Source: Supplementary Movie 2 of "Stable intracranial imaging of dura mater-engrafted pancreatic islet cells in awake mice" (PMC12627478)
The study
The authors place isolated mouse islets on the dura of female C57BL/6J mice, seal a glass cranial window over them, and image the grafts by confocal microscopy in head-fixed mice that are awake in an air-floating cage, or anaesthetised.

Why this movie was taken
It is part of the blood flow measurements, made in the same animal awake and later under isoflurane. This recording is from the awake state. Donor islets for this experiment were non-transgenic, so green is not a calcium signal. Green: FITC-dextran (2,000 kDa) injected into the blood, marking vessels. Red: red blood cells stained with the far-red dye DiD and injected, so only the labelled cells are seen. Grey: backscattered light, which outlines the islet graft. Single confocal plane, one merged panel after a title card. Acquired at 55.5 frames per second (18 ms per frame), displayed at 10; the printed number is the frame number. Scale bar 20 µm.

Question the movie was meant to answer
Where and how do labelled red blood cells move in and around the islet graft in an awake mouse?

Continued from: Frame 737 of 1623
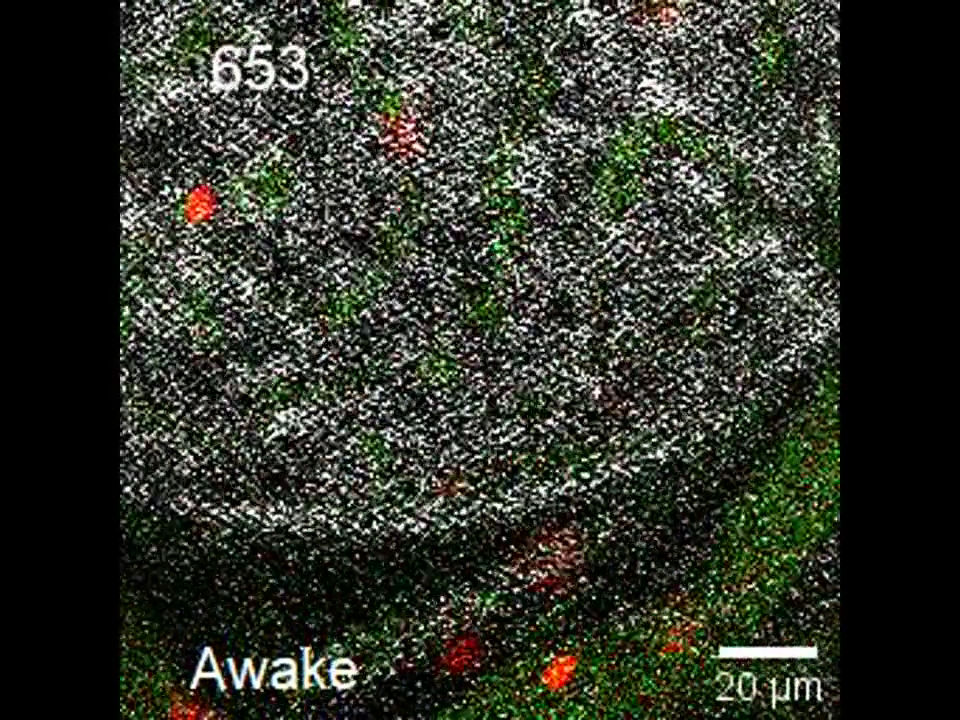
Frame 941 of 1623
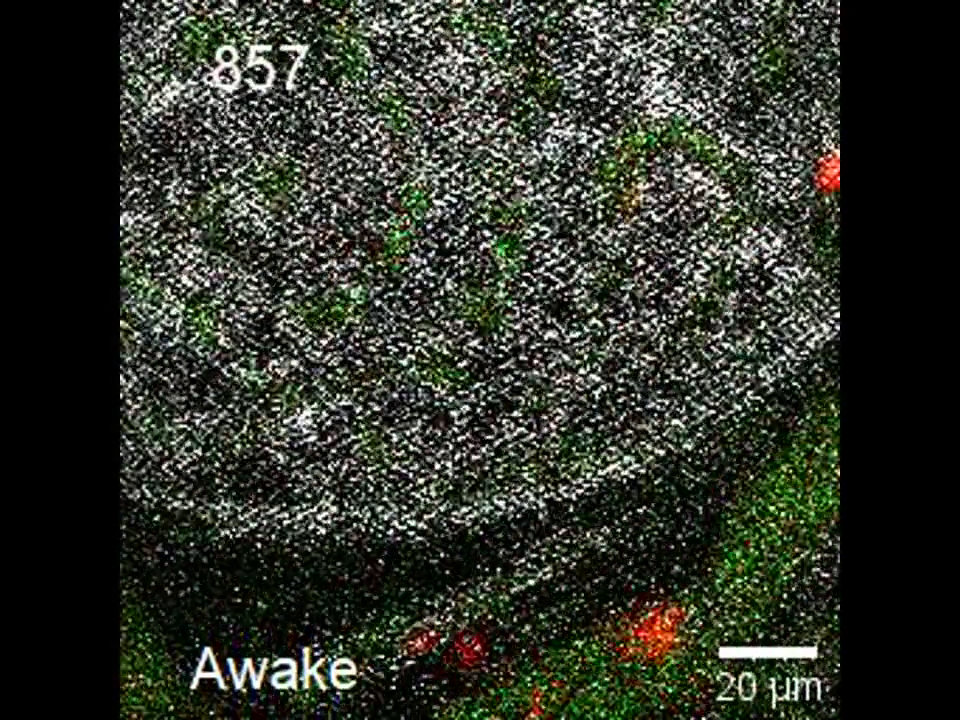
The stalled cell on the graft's far side works free in stages. After its 17 µm jump it barely moves between counters 653 and 668, about 2 µm in 270 ms. It then slides onward, still in the same direction along its capillary, quickening to about 0.15 mm/s as it leaves the field between 680 and 683. Slow escape suggests that resistance in that capillary, or poor pressure along it, outlasted the first release.

Elsewhere flow continues. Labelled cells in the lower border capillary run at about 0.5–0.85 mm/s. One capillary near the lower margin is used again: a labelled cell lies in the same place at 689 and 791, with none there at 722 or 755, so these are separate passages. By 824 the islet holds hardly any labelled cells, yet its dextran-filled lumens persist. Unlabelled cells could still be flowing, so this is no evidence of arrest. A faint labelled cell is probably back in the arc's limb at 857.

In the large vessel, label at 689 is stretched along the axis to nearly 20 µm, far longer than a mouse red cell. Two cells travelling together is likelier than motion during the scan, which would need several millimetres per second.

The dim object has now persisted for about 15 s. Another dim cell lies roughly 9 µm from it at 857, probably in the gap vessel.

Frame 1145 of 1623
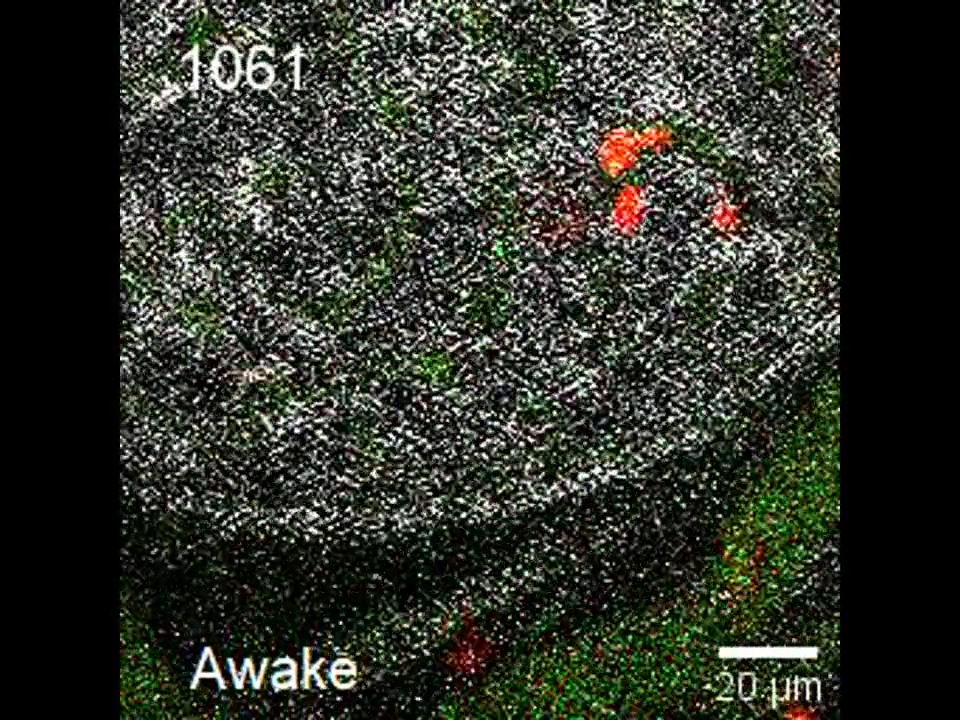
A bunch of red cells enters the arc from a branch outside the focal plane. A blurred labelled cell lies beside the foot of its left limb at counter 1058, and by 1061 at least three labelled cells occupy that limb and the crown, where the signal stretches along the curve. As with earlier cells, the order fits flow from the foot of the limb toward the crown. Uneven sharing at upstream branches or chance grouping of tracer could bunch them.

The opposite limb is probably a different capillary. From 1028 to 1037 a labelled cell travels from near the lower border up the line of that limb and on toward the side margin, about 0.3–0.4 mm/s. The labelled cell beside this limb at 1061, about 20 µm from those in the arc, follows label at nearly the same spot since 1055, so it may be rising through the plane from a third capillary that joins there.

Two bright cells about 16 µm apart at 1028 belong to separate routes: one is that cell, while the other runs the opposite way along the lower border at about 0.7 mm/s.

The large vessel stays plasma-filled but nearly loses its labelled cells by 1061. The dim object has persisted for about 19 s. Its faint neighbour at 857 is no longer distinct by 893, as expected of a passing cell.

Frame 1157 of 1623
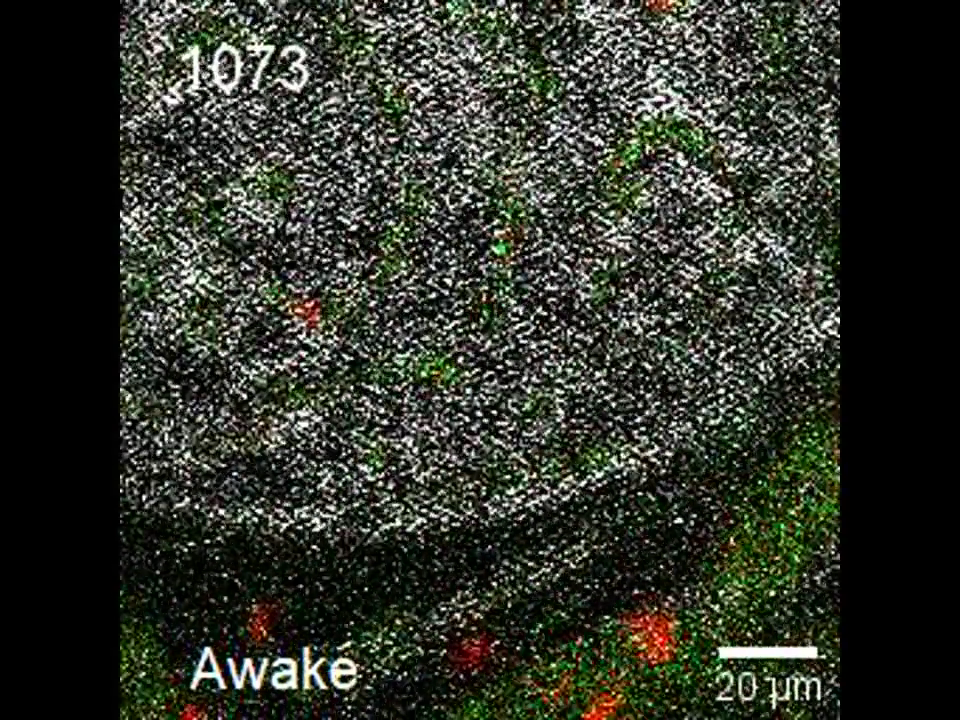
The bunch of red cells crosses the arc and leaves beyond its crown, where the capillary appears to fork. At counter 1064 bright label lies on the shoulder between left limb and crown, and three labelled cells lie beyond the crown toward the side margin. By 1067 the arc is empty and filled with dextran-bearing plasma. Two labelled cells then lie past it about 21 µm apart, one on a branch heading away from the lower border and one on the branch to the side margin. The cells therefore ran up the left limb and over the crown, the trailing one probably near 0.3 mm/s and those ahead about 0.5–0.8 mm/s. Their likeness makes single matches tentative, but the direction agrees with earlier passages.

The large vessel swings from nearly none to about five labelled cells, back to almost none, then several again within 216 ms. Its labelled content is renewed between samples, so most cells probably cross the visible stretch of roughly 90 µm within 54 ms, faster than about 1.5 mm/s; direction stays unresolved.

In the peri-islet gap, a blurred cell shifts only about 6 µm away from the graft between 1067 and 1073, about 0.06 mm/s, perhaps in a slow side branch. The dim object beside the large vessel remains in place.

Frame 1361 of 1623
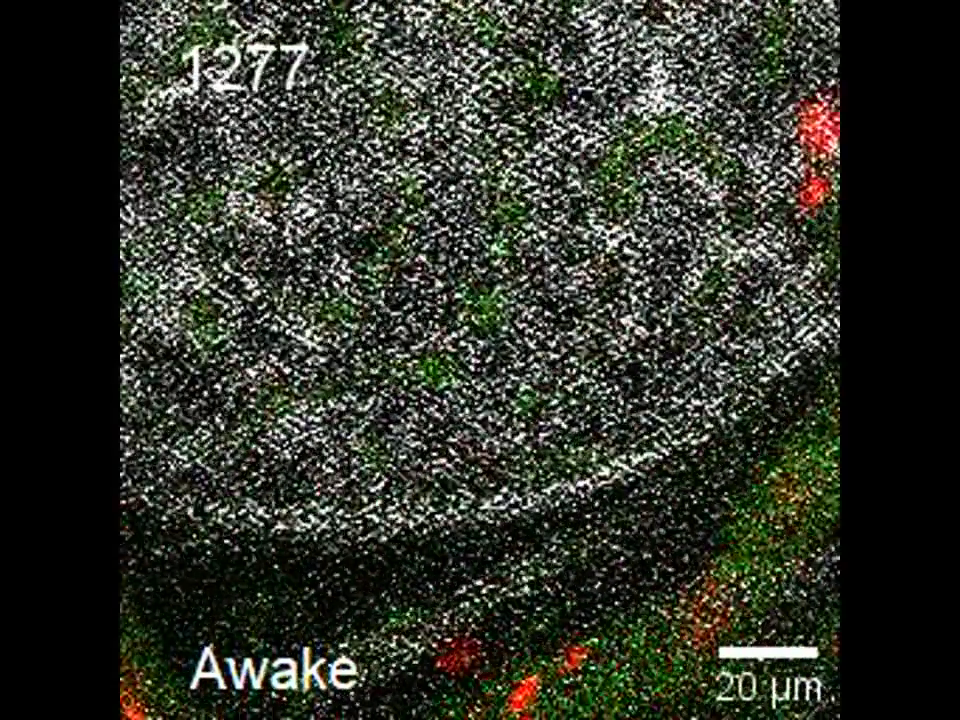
Red cells keep passing through the graft in scattered arrivals, and the arc remains one of their routes. Labelled cells lie in its left limb or crown at counters 1127, 1196 and 1217, and again between 1259 and 1271. At 1220 two follow each other up the limb. By 1223 the limb is clear and two cells lie about 14 µm apart on the branch beyond the crown that leads away from the lower border, which fits 0.7–1 mm/s and supports a fork there.

Labelled cells also occupy the left side and lower border of the islet at 1109 and the central dextran segment at 1175, yet none is distinct inside it at 1142. Brief gaps of this kind reflect sparse labelling, since the same capillaries carry labelled cells shortly before and after.

The lower border capillary keeps its direction, away from the side margin, mostly at 0.65–0.8 mm/s. A route at the side margin is used repeatedly, with cells at 1142 and 1244 and two about 13 µm apart at 1277.

In the peri-islet gap, labelled cells move toward the large vessel at 0.35–0.4 mm/s, opposite to the border capillary. One passes about 10 µm from the dim object at 1211 while that object stays put, now for about 23 s. This suggests an adherent cell or macrophage at the vessel's edge, not a plug.

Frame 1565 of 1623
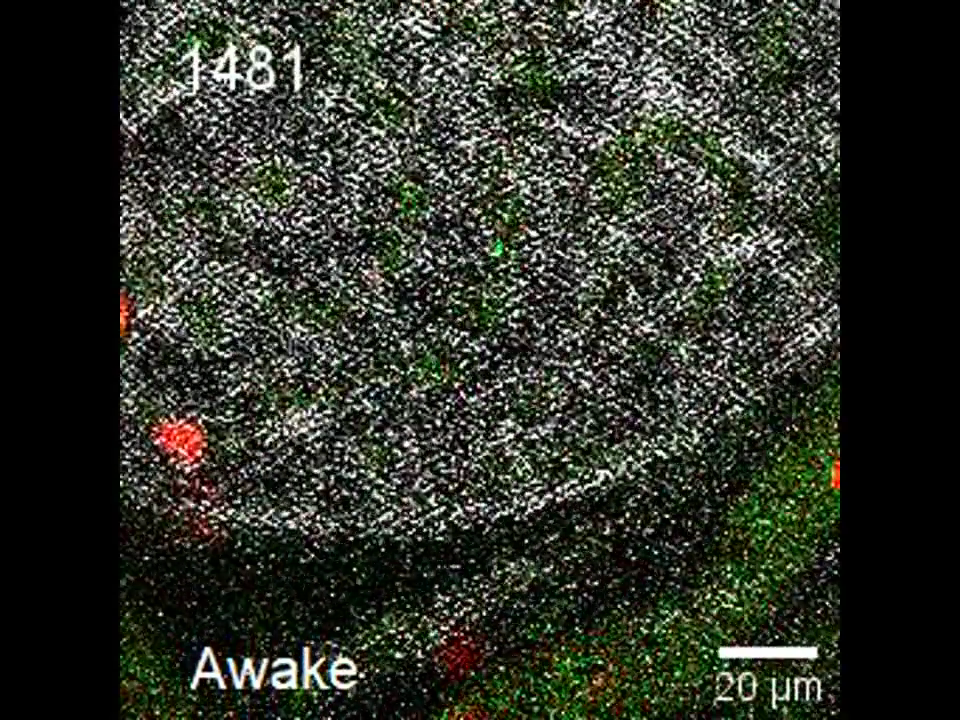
Flow through the graft speeds up sharply in this interval. In the lower border capillary, labelled cells slow from about 0.65 mm/s near counter 1304 to about 0.5 mm/s between 1322 and 1367, then run at 1.0–1.1 mm/s from 1403 to 1466. The change takes at most about 0.7 s and the direction does not alter. The central dextran segment shows a similar trend with fewer cells: they creep away from the lower border at 0.12–0.18 mm/s around 1367–1385, then reach 0.2–0.3 mm/s by 1391 and about 0.47 mm/s in one step at 1418. Change in two capillaries together points to a shared cause upstream, such as arteriolar tone or arterial pressure in an awake animal, though neither is recorded here.

The arc is still in use. A blurred cell lies beside the foot of its left limb at 1448, one is beyond the crown at 1451, and more follow at 1457 and 1472, so the blurred one is probably in the branch that feeds it.

At the side margin, labelled cells lie within a few micrometres of the same place at 1379 and 1415. That place is empty between 1403 and 1412, so the second is a new passage.

The large vessel again swings from a cluster at 1313 to almost no labelled cells at 1481, direction still unresolved, while the dim object beside it stays put.

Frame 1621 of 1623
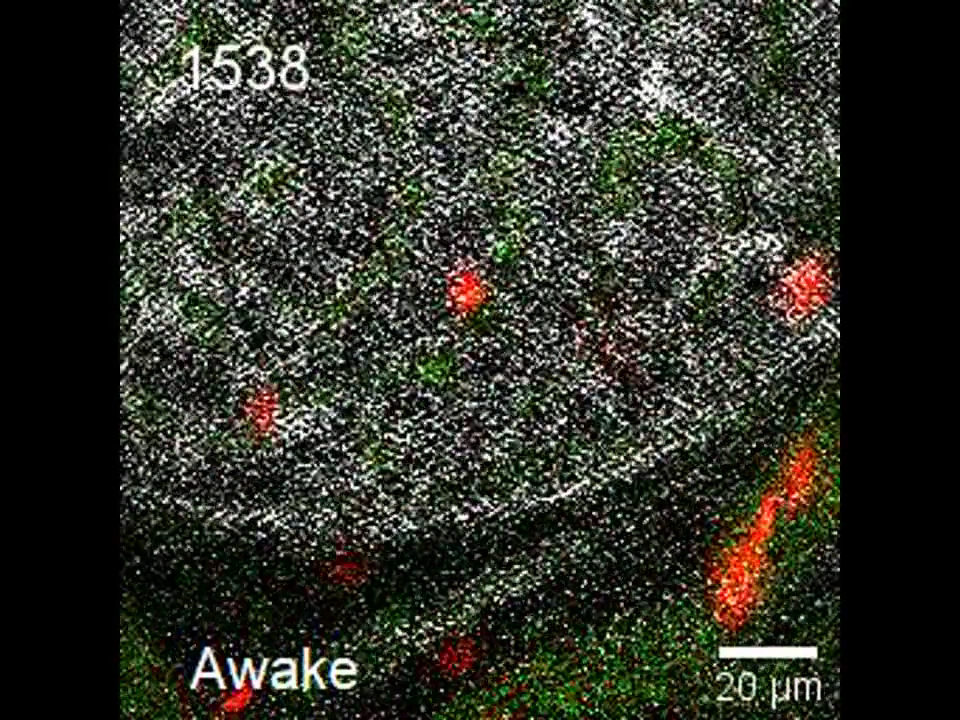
Red cells are still reaching several regions of the awake graft as the recording ends. A labelled cell lies by the arc's left limb at counter 1502 and a small one near its crown at 1520. Labelled cells pass along the lower border, now at about 0.7–0.9 mm/s, and the graft's left side, though the islet is nearly free of them at 1520. In the central dextran segment one cell can be followed from 1529 through 1532 to 1535, moving away from the lower border by about 22 µm each time, or 0.4 mm/s. The cell in that segment at 1538 is therefore a second one, and nothing there has slowed.

The large vessel often carries crowded label from about 1508, ending with a string about 40 µm long. Its broad ends and thin middle suggest several cells in line. Scan motion could not draw one cell out this far at plausible venous speeds, so the cells either met by chance or had aggregated, as dextrans can cause.

Over nearly 28 s, vessel positions and plasma filling persisted, each well-tracked capillary kept one direction, and only a single brief stall stood out. The dim object never left, and the large vessel's direction remains unresolved.

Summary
Engrafted islets need blood both to sense glucose and to release hormones. Here capillaries inside the islet carry plasma and red cells, and a small peri-islet vessel runs beside it. Times use 18 ms per frame. Each well-tracked capillary kept one direction for nearly 28 s, but neighbours often ran opposite ways: cells in the lower border capillary moved away from the graft's side margin at about 0.7 mm/s, while those in the gap just outside ran the other way at 0.35–0.4 mm/s. Inner capillaries carried cells at roughly 0.3–0.8 mm/s. In the dextran-filled arc, cells rose up the left limb, crossed the crown and left through an apparent fork, as a bunch did at 19.1 s. Its opposite limb is probably another capillary. One cell stalled on the far side for about 1.7 s from 10.0 s, then escaped slowly. Near 24–25 s, flow in the border capillary doubled. The large vessel renewed its labelled cells within 54 ms, so it probably flowed faster than 1.5 mm/s.

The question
Largely answered for the graft. Where: labelled red cells move through capillaries inside the islet, along its border, in the peri-islet gap and in the adjacent large vessel (movie frames 89, 329, 1145 and 1621). How: they follow fixed one-way routes with irregular arrivals of label, seen in frames 85–93 for the gap and 1141–1150 for the arc, with one brief local stall (frames 637–763). Opposed neighbours argue against one front of blood crossing the graft, and mixed flow directions are also described for islets in the pancreas [PMC8142941]. The large vessel's direction, and which vessels supply and drain the graft, remain unknown. Unlabelled cells are unseen. The isoflurane movies of this paper show a differently arranged field, so single capillaries cannot be compared between states.

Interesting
First, a single red cell stalled while other capillaries flowed. That it stayed is certain; why is not. A tight bend, adhesion or an unlabelled leukocyte could hold it. Similar brief stalls occur in the cortex of awake mice [PMC12340613]. Leukocyte and endothelial labels, with longer recordings, would show the cause and whether grafts stall more than native islets.

Second, border flow fell to about 0.5 mm/s and then rose to about 1.1 mm/s within 0.7 s, while cells in the central capillary also quickened. The border change is well supported, the link to the central one less so. Arteriolar tone, arterial pressure or movement of the mouse could drive both. Recording pressure, locomotion and feeding-vessel diameter together would test this.

Third, one dim DiD-bearing object beside the large vessel persisted throughout but shifted by about 6 µm, mostly in the first 18 s, while the surrounding tissue moved by less than 0.5 µm. So it moved by itself, or its vessel did. It could be a tethered red cell, a leukocyte or a dural macrophage that took up dye. Confidence in its identity is low. Macrophage, leukocyte and endothelial labels with z-stacks would help.

